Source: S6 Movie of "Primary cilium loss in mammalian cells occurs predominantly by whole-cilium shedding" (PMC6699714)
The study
The authors starve cultured mouse kidney cells (IMCD3, inner medullary collecting duct) of serum so that many form a primary cilium, then add serum back to push them into the cell cycle. They film single live cells by confocal microscopy to learn by what physical means cilia are lost.

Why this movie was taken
It follows one serum-stimulated cell with a cilium and is the top view of the same recording as S5 Movie. Green is SSTR3::GFP, a plasma membrane marker enriched in the ciliary membrane; it can also gather in membrane elsewhere in the cell. Only green is evident in the frames supplied; the axoneme is not labelled. Single panel, 3D rendering of confocal stacks. Stacks are about 54 s apart, with slices within a stack roughly 2.6 s apart. The printed clock runs from 0:00 to about 6:21; it is not time since serum addition. Scale bar 8 µm.

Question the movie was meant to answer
What happens to the green-labelled ciliary membrane over these minutes, and how quickly does any change occur?

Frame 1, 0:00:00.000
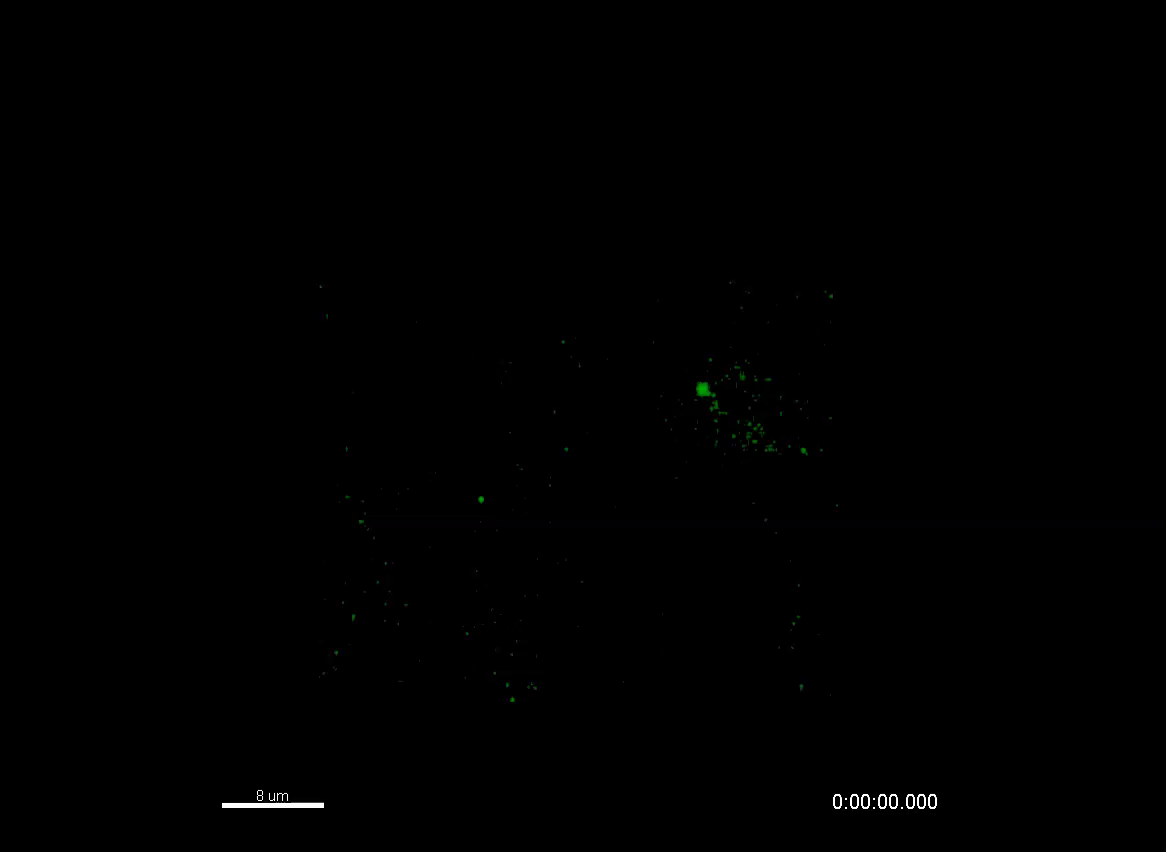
The primary cilium is a single antenna on the apical surface of this kidney cell: a microtubule axoneme grown from the mother centriole (basal body), wrapped in membrane that is continuous with the plasma membrane but kept distinct by the transition zone at its base. Receptors such as SSTR3 concentrate there, so SSTR3::GFP reports the ciliary membrane, not the axoneme. Because the centriole is needed at the mitotic spindle, cycling cells generally lose the cilium. They could shorten it gradually from the tip, bud off small vesicles, or cut it near the base and release it whole. These routes should differ in speed: stepwise shrinkage over successive stacks, versus abrupt loss between two stacks.

At the start, SSTR3::GFP is concentrated in one compact patch about 1 µm across, the brightest structure present. This is most likely the cilium, still attached and pointing up toward the viewer, so its length is foreshortened and cannot be judged from above. Dimmer puncta scattered over several micrometres to one side are probably receptor in vesicles or other cell membrane, perhaps endosomes or Golgi. A bright membrane cluster at the cell surface could look similar to an end-on cilium, so the identification stays provisional without an axoneme label or the side view.

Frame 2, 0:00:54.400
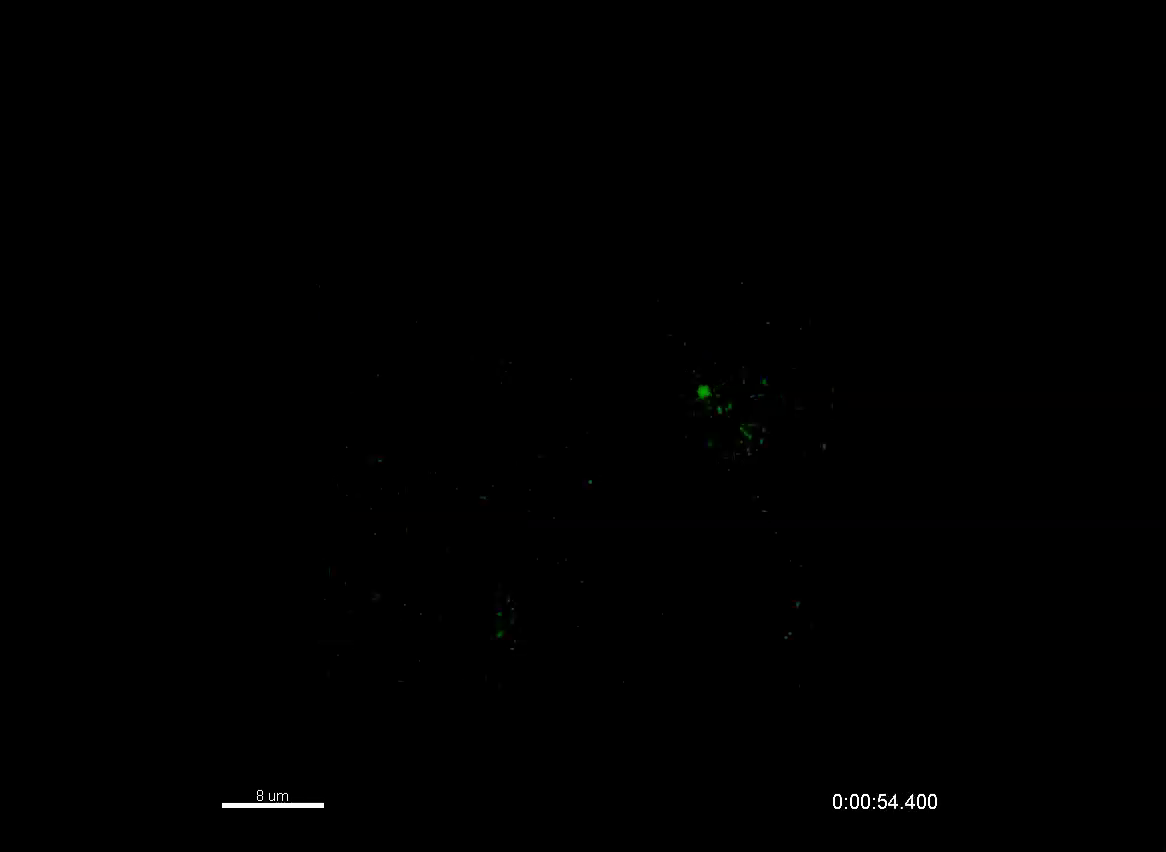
The cell still holds its SSTR3::GFP-rich membrane, presumed to be the cilium, in one place. After one stack interval the patch is just as bright at its centre, and it has moved only about 0.2 µm, as a flexible cilium tethered at its base could do by tilting. Its outline is somewhat smaller, roughly 0.9–1.0 µm across and about a quarter less in area. A slightly different pose, or faint edges falling below detection, could account for that, so one stack is not enough to call it membrane loss. No sizeable piece has clearly left it, which argues against whole-cilium release in these 54 s. Slow shortening is not excluded, because a cilium seen end-on could lose length without its outline shrinking.

The dimmer receptor puncta beside it are rearranged, and fewer are visible. If they are endosomes or other carriers, motor-driven transport could easily carry them micrometres between stacks, so individual puncta cannot be matched. Their thinning is weak evidence for a real loss of receptor, since such faint signals sit near the detection limit, and nothing shows that any of them came from the cilium.

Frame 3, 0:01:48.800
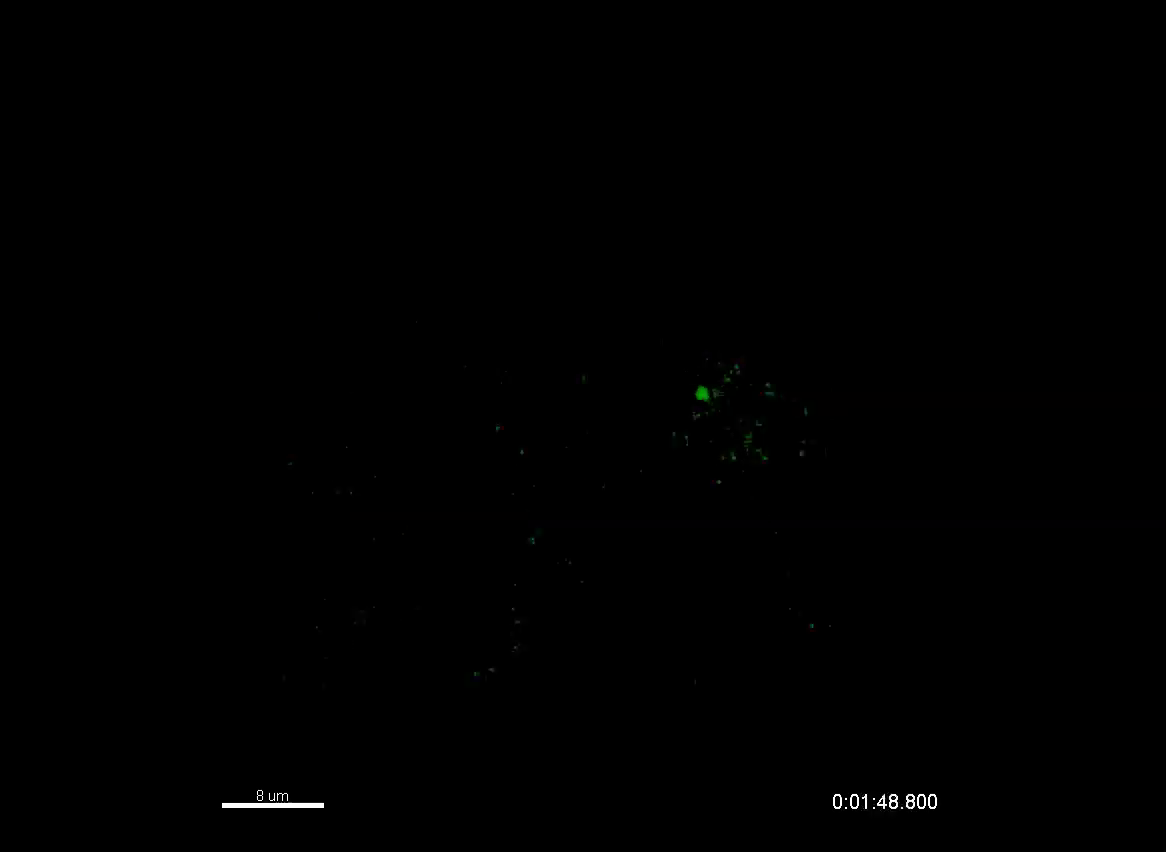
The cell still keeps its presumed cilium. The SSTR3::GFP-rich membrane remains a single patch about 1 µm across and at least as bright as before, within a few tenths of a micrometre of its earlier position. It is now slightly longer than wide, which could be a small tilt bringing part of the shaft into view, but the difference is too small to count as shortening or budding. After almost two minutes, whole-cilium release has not occurred. Any gradual loss has been too slow, or too nearly along the viewing axis, to register from above.

The dim puncta have rearranged again but still lie mostly on the same side of the patch. They are no sparser than before, so the earlier thinning was probably fluctuation near the detection limit, not receptor loss. Their lasting bias to one side would fit an endosomal or Golgi pool near the basal body, though neither compartment is labelled. None can be traced back to the cilium.

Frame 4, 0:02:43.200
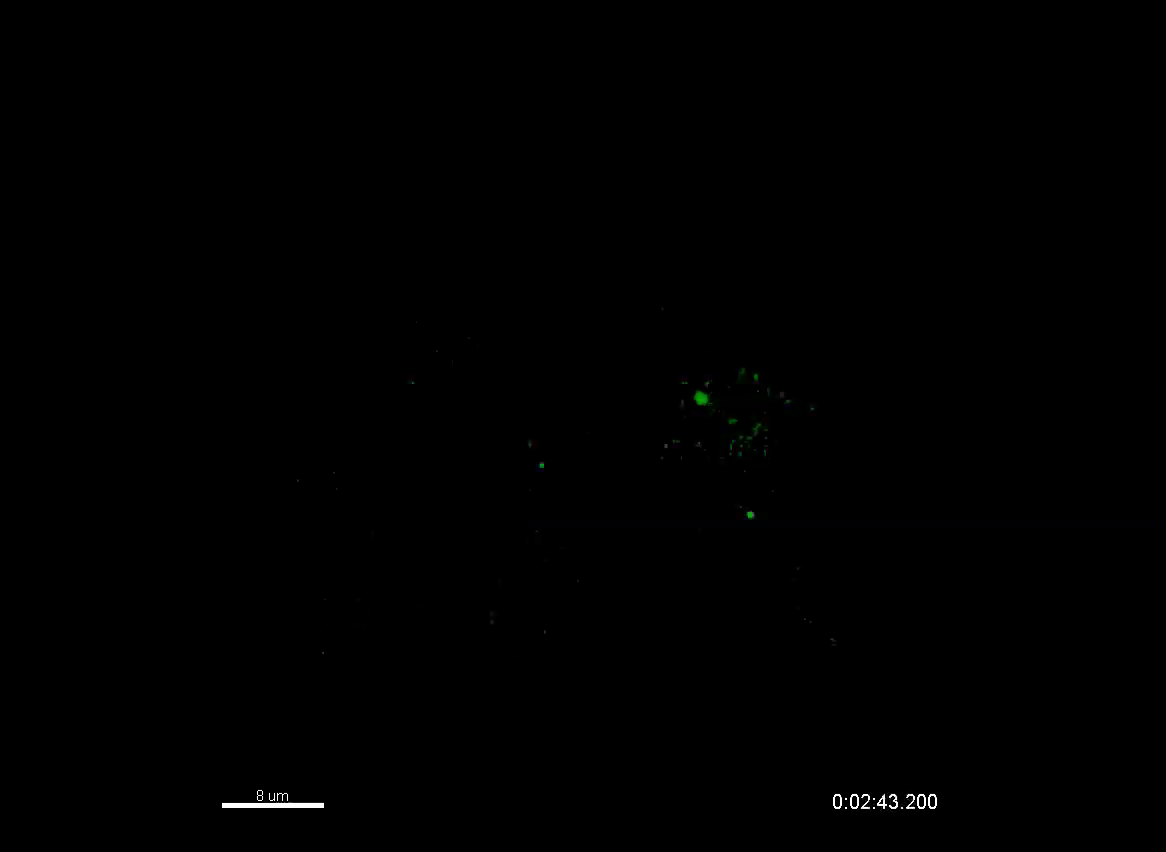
The cell still keeps its presumed cilium, so whole-cilium release has not happened by 2:43. The SSTR3::GFP-rich membrane is about as wide and bright as before and has shifted only about 0.4 µm, still compatible with tilting of a tethered cilium.

What is new is two compact SSTR3::GFP spots, each roughly half a micrometre or less across, about 10 and 14 µm from the patch, where nothing comparable was visible 54 s earlier. They could be membrane vesicles, either free in the medium or carried within this or a neighbouring cell. Budding from the ciliary tip is possible, since ectosomes are known to be shed there in other work, but no spot was seen leaving and the patch shows no matching loss. Drifting particles caught in one or two slices would look the same, so whether the spots persist in the next stack matters.

The dimmer puncta remain clustered on the same side, a little brighter in places, again consistent with an intracellular receptor pool.

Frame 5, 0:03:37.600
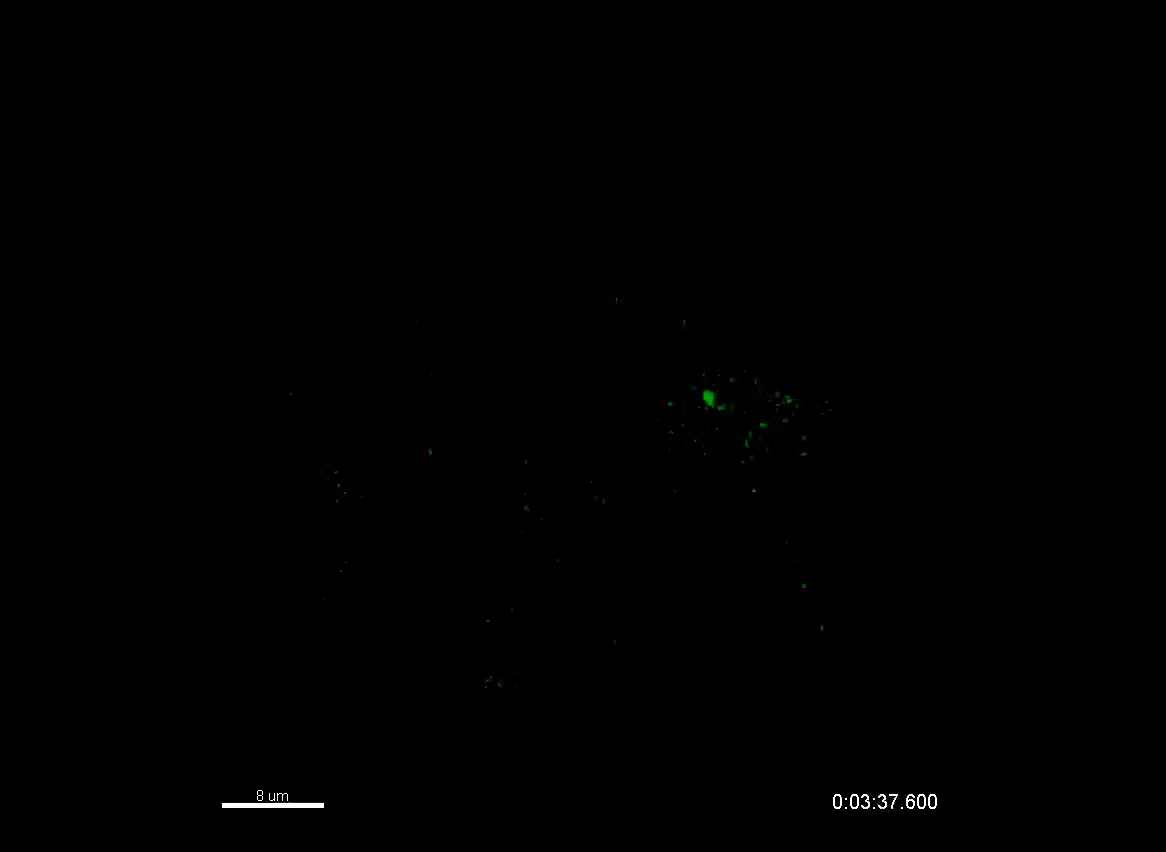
The cell still keeps its presumed cilium at 3:37, but the SSTR3::GFP-rich membrane has changed posture. It has shifted about 0.6 µm and become narrower and longer, roughly 0.8 by 1.3 µm, with one tapered end, while staying similarly bright and covering about the same area. A tethered cilium leaning over, so that a little more of its shaft lies across the view, would explain this without membrane loss. Early deformation before detachment is also possible, but one stack cannot separate the two.

Neither compact spot from the last stack remains in place, and only fainter ones appear elsewhere, several micrometres away. That favours mobile or drifting particles over vesicles held in one place, and weakens any case that they marked lasting release from the cilium. A dim punctum lies about 1 µm from the tapered end, but the surrounding puncta have rearranged again, so it could equally be a passing intracellular carrier as a bud.

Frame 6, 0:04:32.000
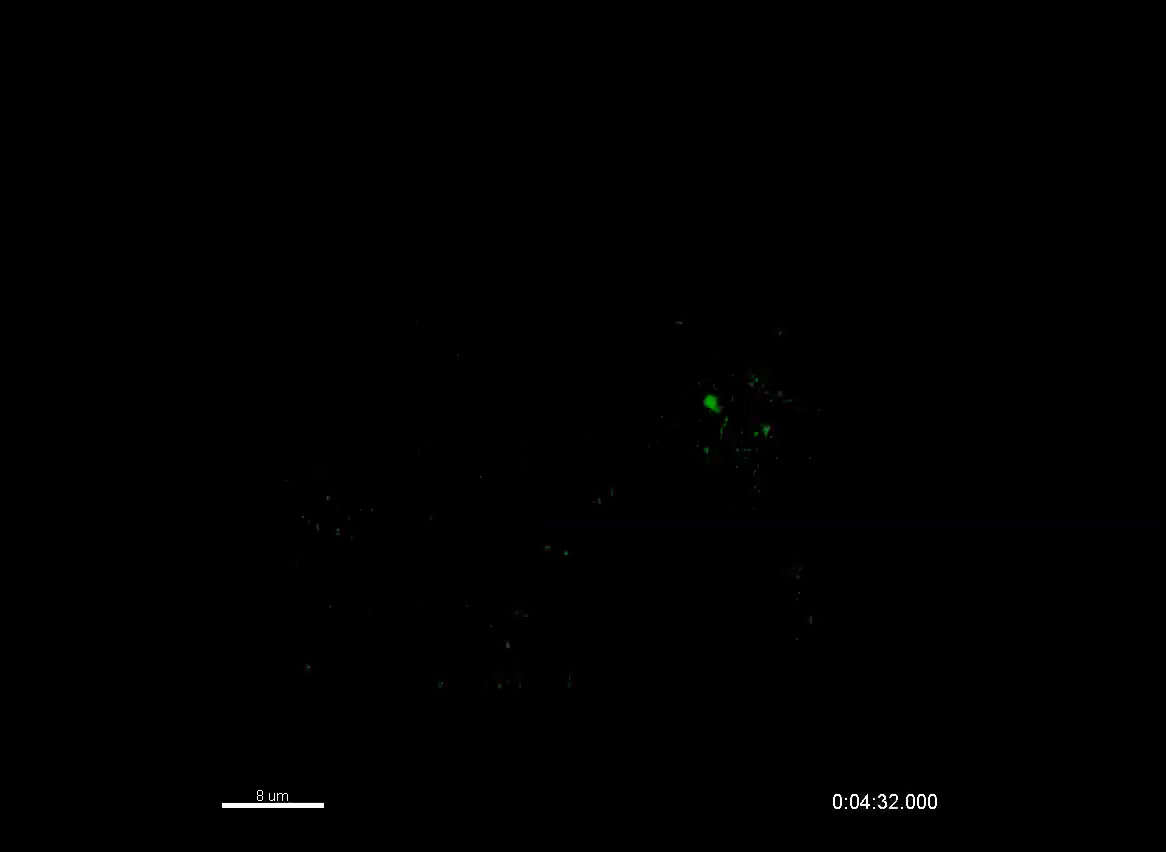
The cell still keeps its presumed cilium at 4:32, so whole-cilium release has not happened. The SSTR3::GFP-rich membrane has moved only about 0.4 µm and is similarly bright. It remains elongated in the same direction as at 3:37, about 1.3 by 0.95 µm without its tail, and is slightly broader. A tethered cilium holding its lean would look like this. The pose has therefore lasted at least one stack, with no membrane loss to suggest that detachment is under way.

A short, dimmer tail now extends from the side where the tapered end and nearby punctum lay. Beyond a gap of about half a micrometre or less lies a thin, broken strand about 1.7 µm long. These could be a membrane tubule drawn from the cilium or its base, or receptor carriers passing beneath it. A carrier moving while successive slices were taken could also smear into a strand, and similar elongated puncta lay about 4 µm away one stack earlier. With no visible continuity and no matching loss from the patch, ciliary shedding is not established.

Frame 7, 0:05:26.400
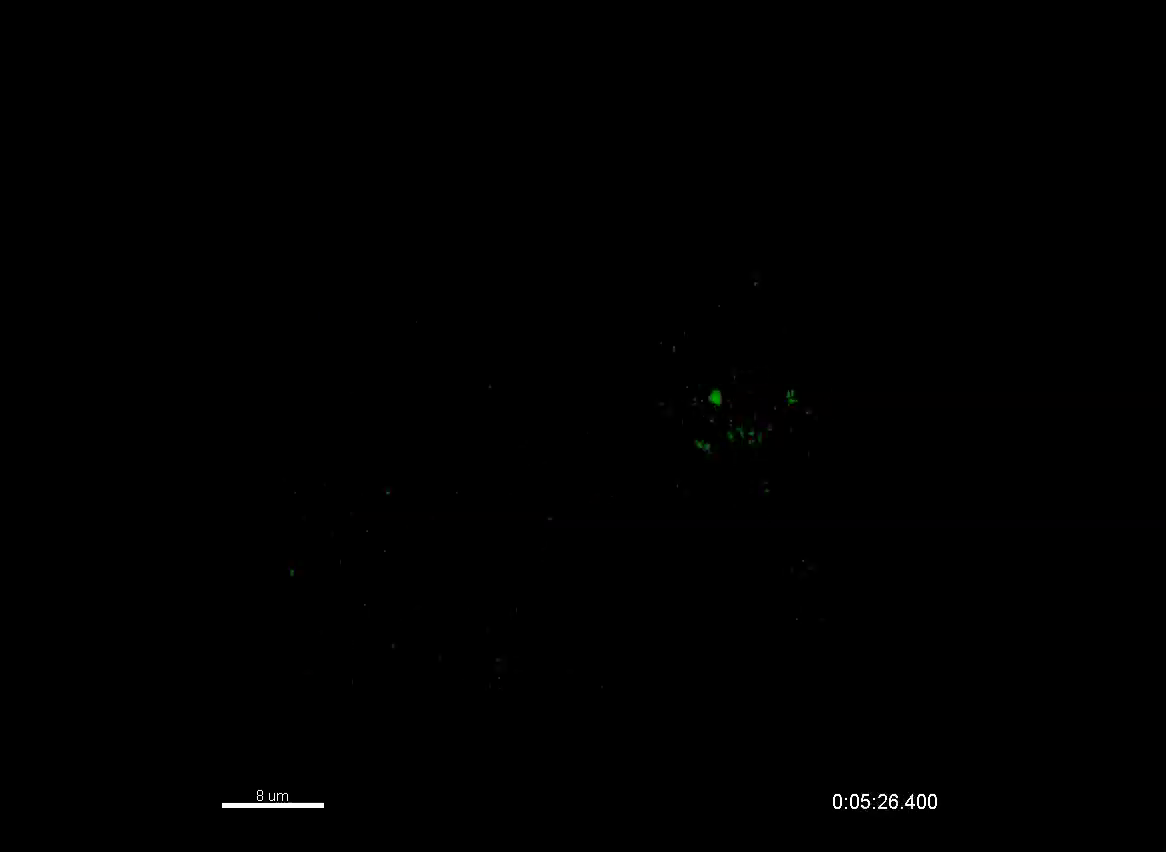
The cell still keeps its presumed cilium at 5:26, so whole-cilium release has not happened. The SSTR3::GFP-rich membrane is similarly bright at its centre, about 0.8–0.9 by 1.2–1.3 µm, and has shifted roughly 0.5 µm. It is still mildly elongated, but its long axis has turned by about 30°, as a tethered cilium swaying to a new lean would do. Its outline is about a quarter to 30% smaller than at 4:32. A similar drop between 0:00 and 0:54 reversed by the next stack, so this one alone does not show steady shortening, and foreshortening still hides the length.

The short tail and the broken strand beyond it are both gone. A tubule could have retracted or pinched off between stacks, but a passing carrier would vanish just as completely. The smaller patch does not decide between them, because outlines vary this much without any strand nearby. The transient strand therefore gives little support to ciliary shedding.

The dim receptor puncta have regrouped into looser clusters, mostly 3–4 µm from the patch on the usual side, with another about 6 µm away. This probably reflects the same mobile intracellular pool; the clusters cannot be traced to the lost strand or to the cilium.

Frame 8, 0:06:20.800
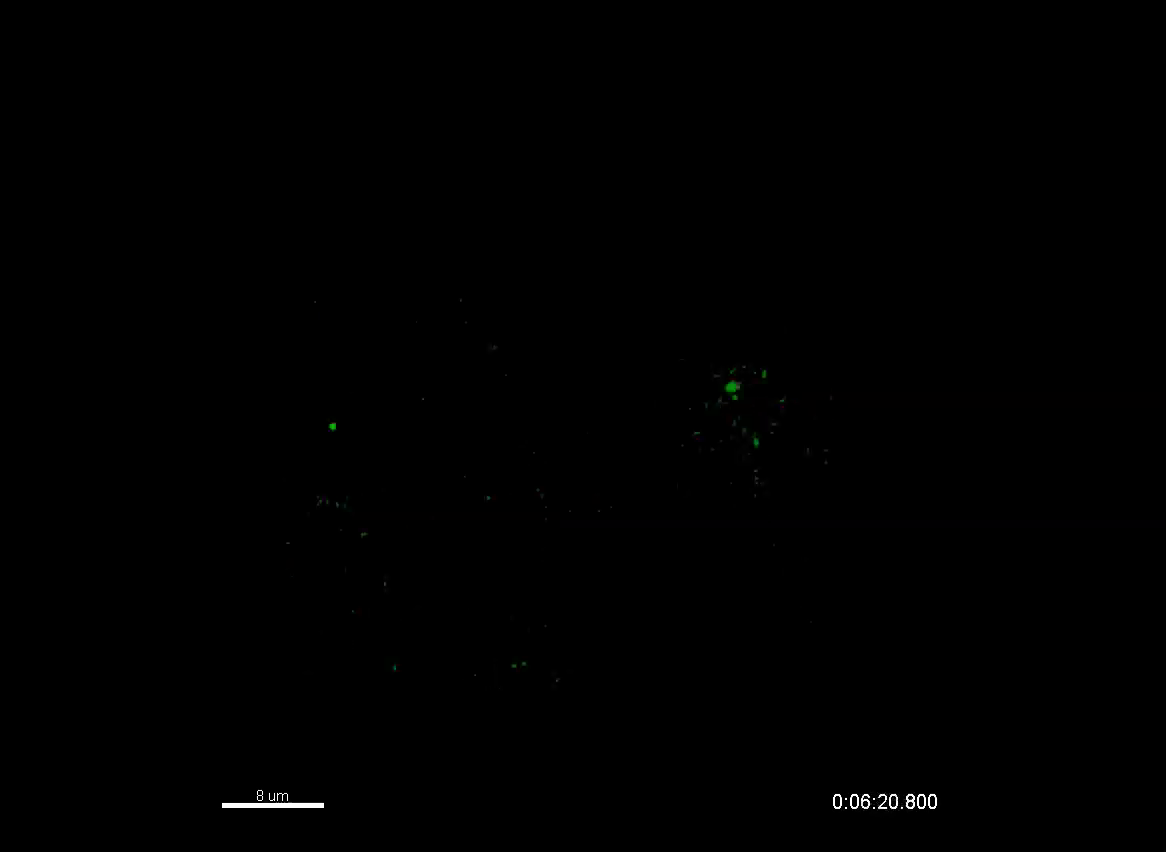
The SSTR3::GFP-rich membrane makes its largest shift so far, but the cell has not lost its presumed cilium. The patch moves about 1.5 µm, roughly two to three times the largest earlier shifts, and is rounder, about 0.8–1.0 µm across, and dimmer at its centre. A small, distinct spot about 0.4 µm wide lies just beside it. Seen from the side in the companion view of the same stack, the membrane is still one upright body about 2.4 µm tall, within the range of the earlier stacks, so the smaller outline from above does not mean that much of it has been lost. There the lower visible end is displaced about as far as the tip and has risen slightly, while the cluster of receptor puncta below stays in place. That is not what a cilium pivoting on a fixed base, or a cell moving as a whole, would do. It fits better with the base shifting or loosening, although the attachment itself is unlabelled. The small spot could be a bud or a passing carrier.

A bright, compact spot also appears about 31 µm away. With the ciliary membrane still intact, it is unlikely to be a large fragment of this cilium, and unrelated spots came and went at 2:43.

Up to 6:20 the membrane shows neither sustained shortening nor release. What has changed is its position, which could be an early step of detachment.

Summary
A kidney cell's primary cilium is a basal-body-anchored axoneme wrapped in receptor-rich membrane, and cells re-entering the cycle usually lose it. In this serum-stimulated cell, SSTR3::GFP-rich membrane stayed as one bright patch about 1 µm across in the first eight stacks. The companion side view shows it as an upright body about 2.2–2.9 µm tall, which supports its identification as a cilium seen end-on. From 0:00 to 5:26 it shifted no more than about 0.6 µm per interval, and its outline fluctuated by up to about 30%. It was mildly elongated from 3:37 to 5:26, with a short tail and separate thin strand nearby only at 4:32. At 6:20 it had moved about 1.5 µm but was still whole. The recording runs on past the last note, and there the main event occurs. At 7:15 the bright patch is gone from its site, and bright compact images lie about 8–17 µm away, strung out above the cell in the side view. At 8:09 a similar chain lies about 34–40 µm away, and by 9:04 the chain is gone. No comparable patch has returned to the site by 9:58. Dimmer puncta, probably intracellular receptor carriers, rearranged throughout and remained with the cell after the cilium left. Isolated bright spots at 0:00, 2:43 and 6:20 came before the loss and are not evidence of it.

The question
The ciliary membrane is lost abruptly, by release into the medium. It persists through 6:20 with no sustained shortening in either view, then leaves its site by the 7:15 stack, in roughly one stack interval of 54 s. Losing about 2.4 µm of height in that time means at least about 2.6 µm per minute. The several images at 7:15 and 8:09 need not be several fragments: slices are about 2.6 s apart, so one drifting piece could be caught repeatedly. The largest image at 7:15 is about as wide and bright as the patch had been, which fits most of the membrane leaving as one piece. The cut was not seen directly, and the axoneme is unlabelled, so the movie shows release of ciliary membrane, not whether the axoneme went with it. In other systems, shedding occurs just distal to the transition zone (PMC7093003).

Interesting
1. The cilium makes small posture changes, then shifts about 1.5 µm in the last stack before release. In the side view its lower end moves as far as its tip while the puncta below stay put, so its anchoring may already have been failing. Confidence is moderate for the movement and low for the cause. Faster imaging with labelled basal body and axoneme would show whether the base moves too or separates from the shaft.

2. The dim receptor puncta stay with the cell after the bright ciliary membrane has drifted away. Most of this pool is therefore separate from the shed membrane, perhaps endosomes or Golgi near the basal body. Confidence is high that the pool remains and low for its identity. Rab11 or Golgi markers, plus photoconversion of ciliary SSTR3 before release, would test identity and exchange.

3. The tail and strand at 4:32 are gone by 5:26, almost two minutes before the loss is seen. They could be a membrane tubule at the cilium or its base, or a carrier smeared by moving between slices. A link to the later release is not shown. Confidence in a tubule is low. Second-scale imaging with a general membrane dye would test continuity, and nocodazole, with its effects on the axoneme checked, would test whether microtubule transport is needed.

